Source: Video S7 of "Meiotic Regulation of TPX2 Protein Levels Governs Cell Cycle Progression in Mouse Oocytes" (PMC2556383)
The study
The authors lower, raise or replace TPX2, a microtubule-associated target of the GTPase Ran, in mouse oocytes, which have no centrioles, and film meiotic maturation in culture to test what TPX2 does in the two meiotic divisions.

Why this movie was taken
It is part of a replacement experiment. An oocyte held in prophase I was injected with siRNA against mouse TPX2 (siTPX2-5h: kept in prophase for 5 h before release) together with RNA encoding full-length human TPX2 fused to YFP, which the siRNA does not target. A companion movie uses a version lacking the first 118 amino acids. The single grey panel is YFP fluorescence; YFP-TPX2 associates with microtubules and serves to follow the spindle. Frames are 30 min apart; printed times are hours after germinal vesicle (nuclear envelope) breakdown, and the last frame reads 16 h. The first frame shows no time. Widefield, 20x objective; no scale given.

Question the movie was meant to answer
When the oocyte's own TPX2 is depleted and full-length YFP-TPX2 is supplied, how do the microtubule structures and the oocyte behave over time?

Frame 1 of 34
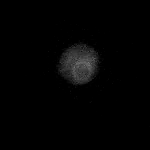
The mouse oocyte is one large cell held in prophase I, its chromosomes enclosed in a nucleus called the germinal vesicle. When released, it normally activates CDK1, dissolves this envelope and, lacking centrioles, builds a spindle from many microtubule-organizing centres and from nucleation around the chromosomes. There, Ran-GTP frees TPX2 from importins; in other systems TPX2 then promotes microtubule assembly and activates Aurora A. The spindle normally moves to the cortex, extrudes a small polar body and re-forms as the metaphase II spindle, where the egg waits for fertilization. Here siRNA targets the oocyte's own TPX2 while human YFP-TPX2 replaces it, testing whether the full-length protein supports these steps.

The oocyte is still in prophase and stores its YFP-TPX2 in the germinal vesicle, which is the whole evenly lit disc; the rounded, off-centre zone with a slightly brighter rim inside it is probably the nucleolus. The surrounding cytoplasm is nearly dark. Importin-alpha carries TPX2 into interphase nuclei (PMC6071224), and this keeps it away from most of the cell's tubulin, which would explain why no asters or spindle are visible. The signal is modest, perhaps because translation began recently or because prophase APC/C-Cdh1 keeps destroying the protein, as known for TPX2 in somatic cells.

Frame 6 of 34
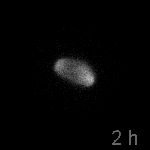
The oocyte dissolves its germinal vesicle and rebuilds the released YFP-TPX2 into an elongated spindle by 2 h. At breakdown the nuclear signal falls by about 70% to a faint outline with one brighter spot, while a very faint haze appears across a disc more than twice as wide, the cytoplasm. This is what release and dilution of a nuclear protein should produce; the spot may be a microtubule-organizing centre.

Within 30 min YFP-TPX2 gathers into an irregular, lobed mass, probably microtubules growing around the chromosomes with help from Ran-GTP. Total signal climbs until about 1 h and then nearly levels off, while the mass keeps lengthening along one axis and gains two polar enrichments and a dimmer middle. By 2 h it is about 1.8 times as long as wide. Motors such as kinesin-5 probably drive this sorting. Recruitment from the cytoplasm and new synthesis could both explain the early brightening. Early elongation need not reflect the supplied protein, because the tubulin-labelled oocyte in the depletion-only companion movie is almost as elongated at the same time. The full-length protein is thus compatible with bipolar assembly here.

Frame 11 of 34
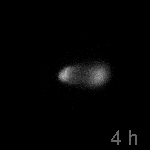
The oocyte is refining the bipolar spindle it built by 2 h rather than starting a new step. YFP-TPX2 concentrates at both poles while the middle dims, most clearly by 3 h, and the spindle lengthens by roughly a fifth and becomes slimmer. In other spindles, dynein and kinesin-5-dependent flux carry TPX2 poleward, so the two caps probably mark sites where microtubule minus ends gather. The dim middle is probably where the chromosomes lie; fixed mouse oocytes also show TPX2 richest at the poles and poorest near aligned chromosomes (PMC9769001). Two caps alone do not mean anaphase, which normally comes several hours later.

The spindle also turns by about 25 degrees and shifts slightly along its axis. By the end one pole is compact, the other broad and hazy, probably because the spindle has tilted out of focus, though a less focused pole is possible. This could be early actin-driven migration, but with no visible cortex, whole-oocyte rolling fits too. The total signal shows no sustained rise while the polar peaks grow until about 3 h, so the caps form largely by redistribution along the spindle. The faint cytoplasmic haze also wanes, as expected if the spindle is taking up free TPX2.

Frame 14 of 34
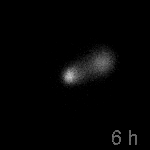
The oocyte is holding a bipolar meiosis I spindle rather than dividing. The two YFP-TPX2-rich poles stay about the same distance apart from 4 to 6 h, so the earlier lengthening has ended, with no sign of anaphase elongation. In mouse oocytes this long pause normally lets kinetochores build stable attachments before APC/C-Cdc20 is fully active. The spindle stays bipolar with full-length TPX2 supplied, but this is not yet evidence that TPX2 maintains it: in the depletion-only companion movie the spindle is still elongated at 6 h too, though already thinner and shorter than at 4 h.

The spindle turns by roughly 20 degrees, mostly because the hazy pole swings while the compact one moves little. Actin-driven repositioning toward the cortex could do this, but there is no clear net migration, and oocyte rolling remains possible.

YFP-TPX2 stays bright at the compact pole while the broad pole fades gradually. Degradation throughout the cell should dim both, so the broad pole is probably tilting further out of focus; local loss of microtubules or TPX2 there cannot be excluded.

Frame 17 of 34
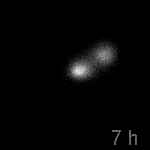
The oocyte still holds a bipolar meiosis I spindle, and its YFP-TPX2-rich poles draw about 20% closer together, partly as the compact pole moves inward. The outline of the whole spindle shortens by only about 5%, so most of this is probably a change in where TPX2 is brightest, or in focus, rather than a shrinking spindle. It is the opposite of anaphase B elongation, so there is no sign yet that the oocyte is separating its chromosomes.

The hazy pole becomes smaller and brighter while the compact one broadens. That recovery argues against lasting loss of microtubules or TPX2 at the hazy pole and favours a change in focus or tilt. In the depletion-only companion movie the tubulin-labelled spindle collapses to roughly half its length by about 7.5 h; this oocyte shows no such collapse, which is the first visible difference between them.

The axis turns about another 10 degrees, mostly early, and then the whole spindle shifts. Actin-driven repositioning or oocyte rolling could explain this. YFP-TPX2 does not fall overall, so the protein is not being destroyed wholesale.

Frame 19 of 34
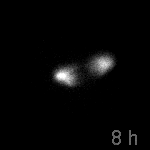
The oocyte's bipolar spindle reaches its greatest apparent length so far, which probably marks the start of anaphase I. The YFP-TPX2-rich poles move about 50% farther apart and the whole outline lengthens by nearly 20%, both mostly in the first half hour. A faint bridge still joins the poles at first, then the middle becomes nearly dark, leaving two separate masses. The brighter pole becomes a sharp tip with a fan opening inward, as expected of a half-spindle with its minus ends gathered.

If APC/C-Cdc20 has released separase, outward sliding could now be separating the poles. The timing fits mouse meiosis I, and in a companion oocyte expressing low YFP-TPX2 the same dark middle appears just as the cortex bulges to form the polar body. With chromosomes and cortex unseen here, a metaphase spindle tilting back into focus remains possible. Both poles sharpen and brighten, so some of the gain is probably tilt.

The axis turns slightly, then swings back about 25 degrees, which suits spindle or oocyte rotation better than steady migration. YFP-TPX2 remains abundant, with no sign of wholesale destruction.

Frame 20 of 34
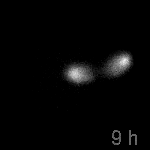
The oocyte keeps moving its spindle poles apart, which strengthens the case for anaphase I. The YFP-TPX2-rich poles separate by roughly another 15% in 30 min, slower than the earlier jump. This time one pole sharpens while the other softens, so the whole spindle coming into focus explains the gain less well than before, though tilt can still contribute.

The whole structure also travels along its long axis, with the formerly hazy pole leading and the other following more slowly. The leading pole has now reached about where the edge of the faint cytoplasmic disc lay in the first hours, so it is probably at the cortex or already bulging outward, unless the oocyte has shifted. The two halves meet at an angle, joined by only a very faint link, as if the half-spindles have become partly independent. Actin-driven movement toward the cortex, with midzone sliding pushing the poles apart, would fit and would precede polar body extrusion. Oocyte rolling remains possible.

YFP-TPX2 becomes brightest at the leading pole as the trailing one dims, probably reflecting changing focus, although real redistribution is possible.

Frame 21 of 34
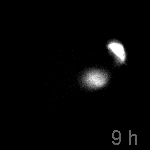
The oocyte appears to be completing the first meiotic division, probably pinching off the first polar body. The two YFP-TPX2 masses lose their faint link, and the leading one condenses within 30 min into a compact, saturated shape, curved outside and nearly flat toward its partner. This would fit a half-spindle packed into a small polar body, its microtubules crowded together, although a move into sharp focus could also brighten it, and saturation prevents measurement.

The trailing mass loses its polar cap and becomes a rounded haze, possibly half-spindle microtubules that stay in the oocyte and reorganize toward meiosis II, or a half-spindle seen nearly end-on. A very faint cytoplasmic haze lies on its far side and none surrounds the leading mass, which supports placing the trailing mass in the oocyte and the leading one outside it. The masses now lie about 20% closer and their axis swings roughly 40 degrees, so elongation has stopped; spindle disassembly, cytokinetic constriction or oocyte rolling could contribute.

YFP-TPX2 persists in both masses, arguing against its complete destruction at this exit. With no membrane or chromosomes visible, polar body extrusion remains an inference, but the timing matches the control companion, which extrudes its polar body at about 9 h.

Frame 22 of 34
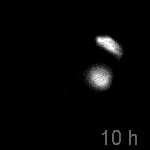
The oocyte seems to have finished separating the two halves of its spindle and to be settling into two compartments, as expected after first polar body extrusion. The YFP-TPX2 masses stay unlinked and barely change their spacing, while the line between them turns by about 20 degrees. The leading mass loses most of its saturation and flattens into a mottled bar lying mostly across that line. Its total signal falls by only about 10%, so its microtubules are probably spreading out more than disappearing, perhaps as they fill a small polar body pressed under the zona pellucida. Some of the change could be focus.

The trailing mass changes from an oval to a nearly round haze without dimming or showing poles. Probably the microtubules kept in the oocyte are reorganizing around its chromosomes toward meiosis II, although a bipolar spindle seen end-on would look the same. Because this mass holds its signal, there is no evidence of cell-wide TPX2 destruction. Two poles reappearing in the round mass would indicate meiosis II spindle assembly.

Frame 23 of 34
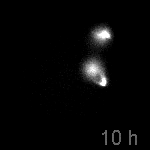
The oocyte appears to be giving the microtubules it kept two poles again, the sign I was looking for of a meiosis II spindle. The round haze becomes an elongated body, with a compact, saturated YFP-TPX2 cap at its far end, a soft bright mass at the end nearer the presumed polar body, and a dim pocket between them that may hold chromosomes. Mouse oocytes skip interphase and keep or quickly restore CDK1 activity, so Ran-GTP and TPX2 could promote reassembly this soon. Much of the change could still be a tilt that brings an already formed pole into focus, or the old half-spindle pole reappearing.

The putative polar body mass changes from a bar to a rounded haze with a saturated core, so its earlier dimming is less likely to mean steady disassembly. Its microtubules may be regathering, or the polar body may have rolled. The faint haze between the masses is too weak to call a midbody.

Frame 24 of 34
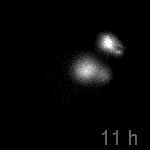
The oocyte keeps a two-lobed microtubule mass, but it loses the sharp pole I took as a sign of meiosis II assembly, so that reading is now weaker. The saturated YFP-TPX2 cap becomes a dim, soft lobe and the main body spreads into a wider haze. The mass's total signal rises by roughly a quarter as it spreads, so defocus is a better explanation than loss of microtubules, although an unstable, still-forming spindle is possible. The lingering asymmetry suggests that two unequal microtubule ends may persist. Very faint signal, probably cytoplasm, lies beyond this mass on the side away from its partner, supporting its place in the oocyte.

The putative polar body mass keeps a bright core and now shows a tapered end with two small foci beside a dark pocket. Its microtubules may be organizing around the expelled chromosomes, or a view of existing structure has changed. The masses come about 15% closer, and the retained array and the line joining the two masses turn in opposite senses, so rigid in-plane rolling cannot explain everything. YFP-TPX2 persists in both.

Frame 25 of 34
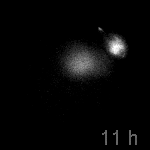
The oocyte still holds two separate microtubule masses, and neither resolves into a clear spindle, so this interval neither confirms nor rules out meiosis II assembly. The mass it kept spreads into a broad, single-lobed haze as its YFP-TPX2 peak falls. Because the signal widens as it dims, the mass has probably moved further out of focus, though some microtubule loss is possible.

The putative polar body mass stays compact and bright but becomes rounder, and its two foci and dark pocket largely disappear. That suggests they were a passing view, not a lasting arrangement around expelled chromosomes. The line between the masses turns by roughly 25 degrees, so the polar body or the whole oocyte may still be rolling.

A small, sharp, comet-shaped streak appears beside the polar body mass, its thin tail pointing toward it. It could be the midbody, a bundle of microtubules left by cytokinesis, rotated into focus. It lies off the direct line between the masses, so a small aster or detached microtubule bundle is also possible.

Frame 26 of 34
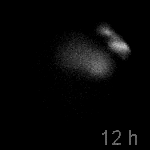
The oocyte rearranges the microtubules in its presumed polar body more clearly than those it kept. The compact YFP-TPX2 mass stretches into a bar with a large body and a smaller lobe, joined by a dimmer neck. The small lobe lies where the comet-shaped streak was, so I now favour the streak being part of the polar body's own array rather than a midbody or a detached aster. The two lobes could be ends of a crude spindle-like array, or one flattened array seen side-on as the polar body rolls, which would also explain the earlier bar. Its saturation disappears, probably through spreading or defocus.

The retained mass is again two-lobed but very soft, with its brighter part now nearer the polar body. Its long axis runs roughly along the dark gap between the masses, as a metaphase II spindle parallel to the cortex might, but no focused poles appear. Assembly therefore remains unproven; tilt or partial disassembly also fits.

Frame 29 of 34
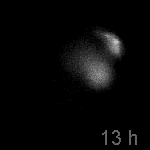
The oocyte keeps its two microtubule arrays apart, and the one in the presumed polar body is reshaped far more than the one it retained. The polar body array first stretches by about 40% into a thin, outward-curving arc with a bright YFP-TPX2 focus at each end, then shortens within 30 min into a thick bar with a bright internal strand, and finally forms a soft, outward-curving cap. The paired end foci suggest a crude two-ended array, but it does not last. The polar body may be deforming its contents against its cortex while microtubules grow and shrink; rolling contributes too, though it alone explains less well why the array lengthens.

The retained mass stays two-lobed and turns by about 20–25 degrees without sharpening. Because its partner changes so much meanwhile, whole-oocyte rolling cannot explain everything. This lasting elongation modestly supports a meiosis II spindle held out of focus, but without distinct poles or chromosomes it remains unproven. YFP-TPX2 persists in both compartments.

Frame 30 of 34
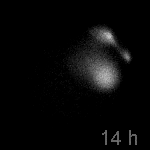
The microtubule array in the presumed polar body becomes two-ended again, as a large YFP-TPX2 body tapers through a thin neck to a small, separate focus. From end to end it is about 40% longer than the soft cap of 30 min earlier. Because a similar large-and-small arrangement has come and gone since about 12 h, a two-ended array may persist there and be only intermittently visible. It could be a crude spindle-like array stretching, or the polar body may be starting to fragment, as mouse first polar bodies often do. With no membrane visible, rolling that exposes a bent array also fits.

The retained mass keeps its orientation, but its lobe nearest the small focus becomes brighter and rounder while the other stays faint. Its total signal rises by about a fifth, so besides focus or tilt, a real gain of microtubules or TPX2 in the oocyte is plausible. No sharp poles appear, so a meiosis II spindle remains unproven.

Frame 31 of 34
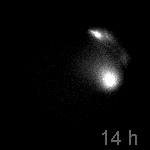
The oocyte gathers the microtubules it kept more tightly at one end, which modestly strengthens the case for a meiosis II spindle with one pole in view. The brighter lobe of YFP-TPX2 becomes compact and saturated within 30 min, while the other stays a faint haze. This is probably a pole moving into focus or an unequally tilted spindle, as the lobe narrows while it brightens. Added microtubules or TPX2 could contribute, but with no sharp second pole, bipolarity remains unproven.

The presumed polar body spans about the same length, but its YFP-TPX2 shifts to the end away from the small focus, forming a bright, tapered tip. The small focus fades to a faint patch and the neck softens into a dim outward curve. This weakens my fragmentation idea, as no separate piece breaks away. A bent array rolling through focus fits best, although microtubules may also be lost at one end and gathered at the other. The opposite changes within one compartment argue against general TPX2 destruction.

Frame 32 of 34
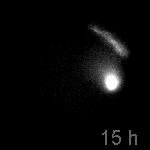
The oocyte concentrates its retained microtubules still more sharply at one end, continuing the trend toward a focused pole. The YFP-TPX2 core becomes a larger, evenly saturated oval with a crisper edge, while the other lobe stays a faint haze nearer the polar body. The narrower halo suggests that better focus explains part of this, though microtubules or TPX2 may also be accumulating. A tilted metaphase II spindle fits, but a single-ended array does too, and no second pole has appeared.

The presumed polar body turns its bent, gapped array into a nearly straight, continuous bar. The bright tip fades to a thin taper, the dim neck fills, and the strongest signal moves to the half that was faint. One flattened array rolling through focus explains this better than two separating pieces, further weakening my fragmentation idea, although microtubules could also be redistributing along it. YFP-TPX2 remains on microtubules in both compartments, so the protein has not been cleared after the first division.

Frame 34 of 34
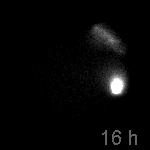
The oocyte ends the movie holding the microtubules it kept in one compact array, without dividing again, as expected if it has reached metaphase II arrest. The saturated YFP-TPX2 oval barely changes over the last hour. Its faint companion lobe shrinks and swings closer to it, probably because the array is turning toward an end-on view, although microtubules there may be lost. The oval need not be one pole: it could be most of a tilted spindle. It lies near the edge of a very faint cytoplasmic disc, fitting a cortical metaphase II spindle, but two poles are never resolved.

The presumed polar body's bar, which lies outside that disc, loses its taper, broadens and dims slightly. Defocus fits best, though microtubules may be disassembling there. The retained array's measurable signal falls by about a quarter as the companion lobe fades, but saturation hides any gain in the core and the cytoplasmic haze does not fall, so a general loss of TPX2 is unlikely.

Full-length YFP-TPX2 thus accompanied bipolar assembly, probable first division and a maintained second array. The depletion-only companion oocyte instead collapses its spindle by about 8 h and extrudes no polar body by 15 h, so the comparison favours rescue, with only one oocyte on each side.

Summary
A mouse oocyte builds its spindle without centrioles, using multiple organizing centres and Ran-GTP around chromosomes. Here full-length YFP-TPX2 follows the microtubules. In prophase the oocyte stores YFP-TPX2 in its germinal vesicle, with a visible nucleolus. At nuclear envelope breakdown the protein disperses into the cytoplasm, then gathers into an irregular mass and an elongated two-ended spindle by 2 h. TPX2 concentrates at both poles by 3 h while the cytoplasmic haze wanes, and the oocyte keeps this bipolar spindle through 7 h as it turns. Between about 7 and 9 h the poles move apart and lose their link, probably through anaphase I and first polar body extrusion. From 9 h two microtubule masses persist, one inside and one outside a faint cytoplasmic disc. The presumed polar body array repeatedly changes shape, while the retained array is often blurred and two-lobed. By 16 h the retained array is a compact, bright oval near the edge of the disc, with no further division, fitting metaphase II arrest. Its bipolarity is unproven, and focus or tilt explains much apparent remodelling.

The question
The movie answers partly. In this oocyte, given siTPX2 and full-length YFP-TPX2, microtubules form a bipolar spindle by 2 h (frame 6) and keep it through 7 h (frame 17). The poles then separate (frames 19–21), probably extruding a polar body, and two masses persist from 10 to 16 h (frames 23, 29 and 34). The oocyte does not visibly divide again. The companion movies sharpen this. With siTPX2 alone the spindle also elongates by 2–4 h, then collapses by about 8 h with no polar body by 15 h; the control extrudes its polar body at about 9 h and keeps a second spindle. The informative difference is therefore keeping the spindle past 7 h and dividing, not early bipolarity, which agrees with other TPX2 depletions that collapse spindles in meiosis I (PMC9769001). A normal second spindle is not shown, because two lasting poles never resolve. Chromosomes and membrane are unseen, so accurate segregation and cytokinesis are inferred. Depletion in this oocyte is unverified, and one oocyte per condition cannot prove rescue.

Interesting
1. The oocyte seems to gain YFP-TPX2 after the first division. The retained array's total signal roughly doubles between 9 and 14 h and the cytoplasmic haze reappears, while the presumed polar body's signal declines. Endogenous TPX2 likewise shows no significant drop at anaphase–telophase I and is highest in metaphase II (PMC9769001). TPX2 may escape destruction at this exit, or rapid translation may replace it. Persistence is clear; the size of the gain is uncertain because of focus and saturation. Test: measure YFP against a co-injected stable reporter, adding cycloheximide or proteasome inhibitor, and compare degradation-resistant TPX2.

2. The presumed polar body retains a changing microtubule array for about 7 h. It may keep assembling microtubules around expelled chromosomes. Persistence is well supported, but active remodelling is only moderately likely because rolling could mimic it. Test: confocal stacks with histone and membrane markers, plus tubulin photoactivation to measure turnover.

3. Spindle elongation by 2 h may not depend on TPX2. The depletion-only oocyte is almost as elongated at 2 h, whereas the control spindle is still stubby and reaches a similar shape between 3 and 4 h. Early narrowing may thus reflect fewer microtubules in both siTPX2 oocytes. Confidence is low: there is one cell per condition, and tubulin and YFP-TPX2 are different labels. Test: time bipolarity in control, depleted and rescued oocytes with the same tubulin and pericentrin labels while titrating the RNA.

